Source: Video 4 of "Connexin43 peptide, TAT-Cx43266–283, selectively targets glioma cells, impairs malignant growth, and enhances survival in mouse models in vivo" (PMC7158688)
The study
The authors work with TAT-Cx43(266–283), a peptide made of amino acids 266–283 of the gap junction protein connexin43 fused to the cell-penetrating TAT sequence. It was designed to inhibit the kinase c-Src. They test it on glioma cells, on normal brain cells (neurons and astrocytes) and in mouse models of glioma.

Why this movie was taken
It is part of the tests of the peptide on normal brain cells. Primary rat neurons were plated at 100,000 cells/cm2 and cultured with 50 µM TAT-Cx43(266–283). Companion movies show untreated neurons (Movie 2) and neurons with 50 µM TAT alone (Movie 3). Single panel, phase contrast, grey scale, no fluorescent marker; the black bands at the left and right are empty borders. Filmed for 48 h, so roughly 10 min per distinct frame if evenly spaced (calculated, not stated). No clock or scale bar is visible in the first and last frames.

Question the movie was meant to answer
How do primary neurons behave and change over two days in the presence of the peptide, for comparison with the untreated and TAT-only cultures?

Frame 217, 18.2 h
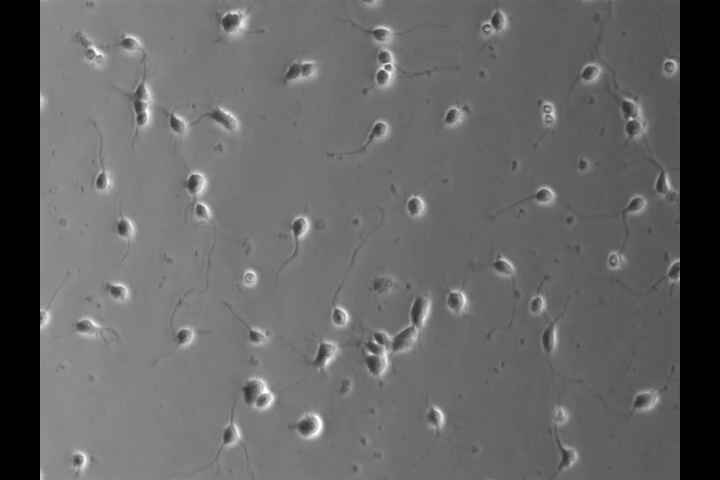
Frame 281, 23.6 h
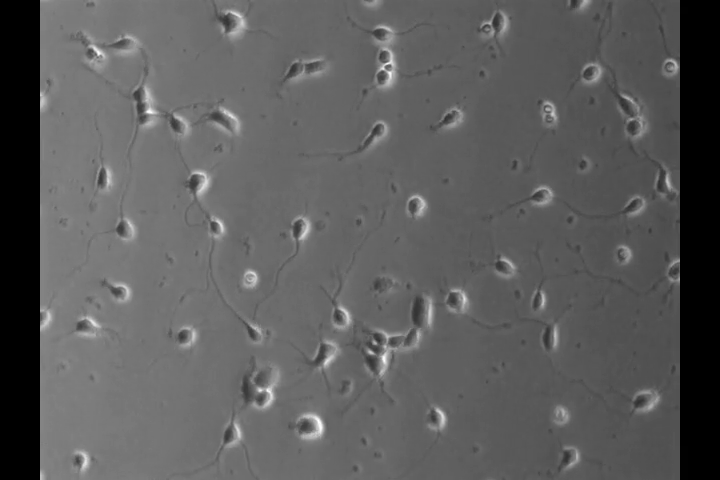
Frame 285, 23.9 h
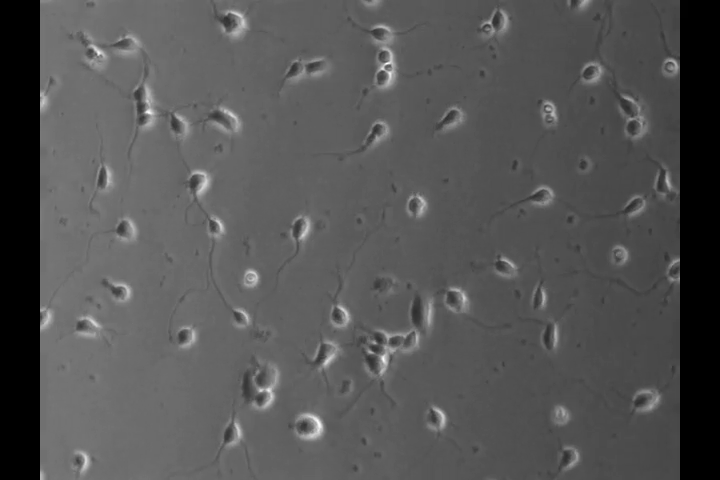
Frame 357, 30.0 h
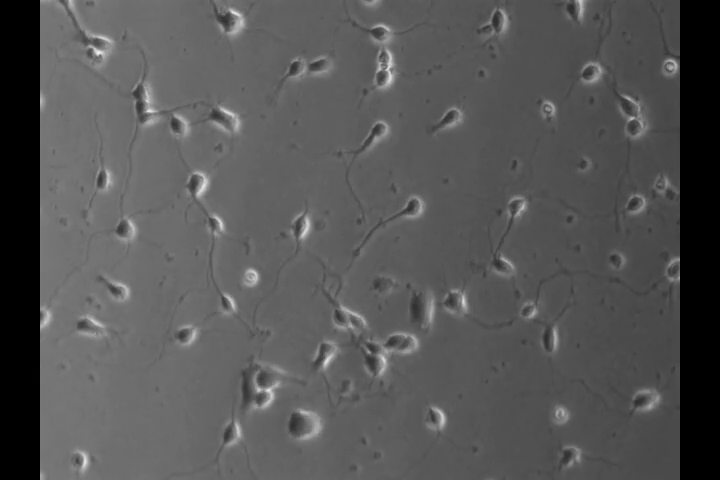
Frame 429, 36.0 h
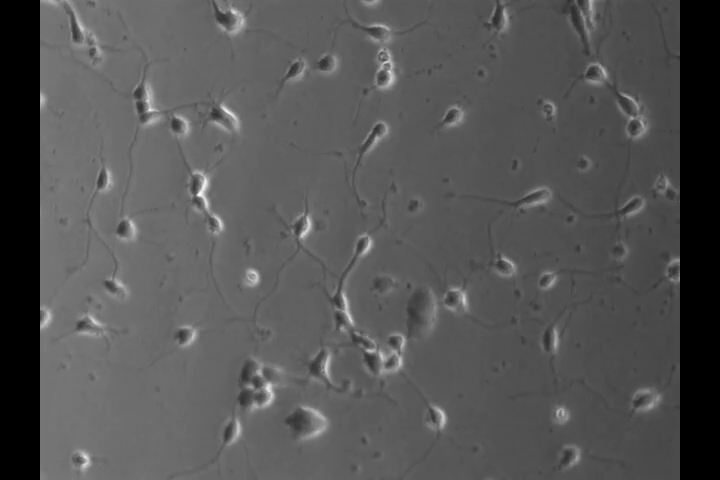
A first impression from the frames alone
Departing neuronal cell bodies leave granular footprints that stay in place for many hours. Seen: at least three living neurons leave a dark, granular patch where the soma had been. The small neuron left of centre does so by 16.4 h, the lower shuttling neuron by 21.9-23.2 h, and the neuron above the cluster by 34.3-35.6 h. The patches do not follow the cells, and remain visible for much of the rest of the movie. The third is still there at 48 h. A similar faint mark remains beside the bipolar neuron after its ring-like neighbour vanishes at 11-12 h, and the flat remnant near the centre at 0 h has the same texture, so it may record a cell lost before filming. Known: migrating cells can leave membrane, integrin-rich adhesion material or migrasome-like vesicles behind. Inference: the somata may be torn from mature adhesions and shed membrane or matrix, so that much apparent debris maps former cell positions. Preexisting debris hidden under each soma, or a mark on the coating, could look alike.

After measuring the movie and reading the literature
Young neurons leave granular marks where they sat
In two treated rat neuron cultures, 6 of 10 neurons seen crawling away from where they first settled left a grainy patch at that spot for many hours (4 strong, 2 faint), which may be material torn from the cell, although what it is made of was not tested and debris already lying under the cell cannot be excluded.

What the patches are made of cannot be tested here: the movies carry no membrane or adhesion marker. What can be seen is that some neurons leave a granular patch where they first sat. In the peptide movie this happens in 4 of 7 self-driven departures, in TAT alone in 2 of 3. The untreated movie does not settle the matter: one of three departures shows small granules, one none, and one is hidden by neurites. So the claim covers two treated cultures, and an effect of TAT itself remains possible. It is not specific to the connexin peptide.

The best cases are clear. One neuron leaves within about two frames at 15.3 h and exposes a two-part patch; another stretches out at 33.7 h and uncovers a compact disc that hardly fades by 48 h. Drift is about 2 px. Most, but not all, dark pixels lie inside the earlier outline (53-84% in A-C). The lower shuttling neuron is weaker, since one granule was beside it from about 4 h. The mark beside the bipolar neuron comes from a ring-like cell that vanished and does not count.

Could this be debris uncovered by chance? Random soma-sized windows hold comparable texture in 1.5-4.8% of cases, and texture like the compact disc in 0.1-0.4%; 4 of 10 departures in the treated movies reach that first grade. At 8 sites vacated by phagocytosis or detachment, none does. However, two of the six patches are faint enough to fall within chance, some control sites score at that faint grade, departures were picked by eye, and debris may cling to cells. Lysed cells also make similar discs. I put material left by the departing cell at about 65% and hidden debris at about 30%.

The paper uses these movies only to report unchanged development and motility, and Figs 1, 2, S1, S2 and S3 show no such patches. The nearest paper opened, PMC3062553, describes membrane footprints of fibroblasts and adhesion release in migrating neurons; migrasomes are already reported for primary neurons (PMC12882532). What remains is the time-lapse link to a neuron's first resting site. One neuron stays joined to its patch and returns beside it about 26 h later; that is a single event. A membrane dye with an integrin or TSPAN4 reporter, and blind counts per departure in untreated cultures, would decide.

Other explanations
1) Debris or a dead-cell ghost already under or stuck to the soma: about 30%. For: B's early granule; lysed cells make similar granular discs (main (653,401), TAT (551,278)); the site under a soma cannot be seen; debris may cling to cells, so random windows could understate the chance. Against: the chance test and 0 of 8 control sites at B's grade, though phagocytes could also remove debris and detached cells may never have attached firmly. 2) Compression ghost, drift or focus: under 2%; patches last 14 h or more and keep fixed positions. 3) A mark or pit in the coating under every cell: under 3% (0 of 8 sites). 4) A peptide effect: not needed, since TAT alone shows it; but an effect of TAT itself cannot be excluded, because the untreated movie is unsettled.

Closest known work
Nearest: PMC3062553 (opened), migrating SVZ neurons. It says fibroblasts break off membrane and leave a trail of membrane footprints on the substrate (its refs 25, 26), and that blocking dynamin leaves adhesion protein and a tail at the neuron's rear. Same: release of the rear as the soma moves. Differs: footprints are described for fibroblasts, not untreated neurons. PMC12882532 (opened): rat E18 cortical neurons with extracellular aggregates thought to be partly extruded by migrasomes; states that migrasomes were identified in primary mouse hippocampal neurons. Differs: cryo-EM, not tied to a vacated soma site. PMC11473597 (opened): review; migrasomes may act as 'cellular footprints'. Ma 2015 (PMC4650581) could not be opened. Left as new: only the time-lapse link between a neuron leaving its first resting site and a lasting soma-sized patch there.

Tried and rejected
Automatic residual values at vacated sites mixed migration, lysis, debris and neurites, so each site was viewed. A texture threshold fails for weak patches and for sites crossed by neurites or next to somata. The second-resting-site test was tried on neuron A and is inconclusive. Peptide specificity was rejected because TAT alone shows it. My earlier count of 7 clean control sites is corrected to 8, clean only at the stronger grade. No search hit described soma-sized footprints of cultured neurons.

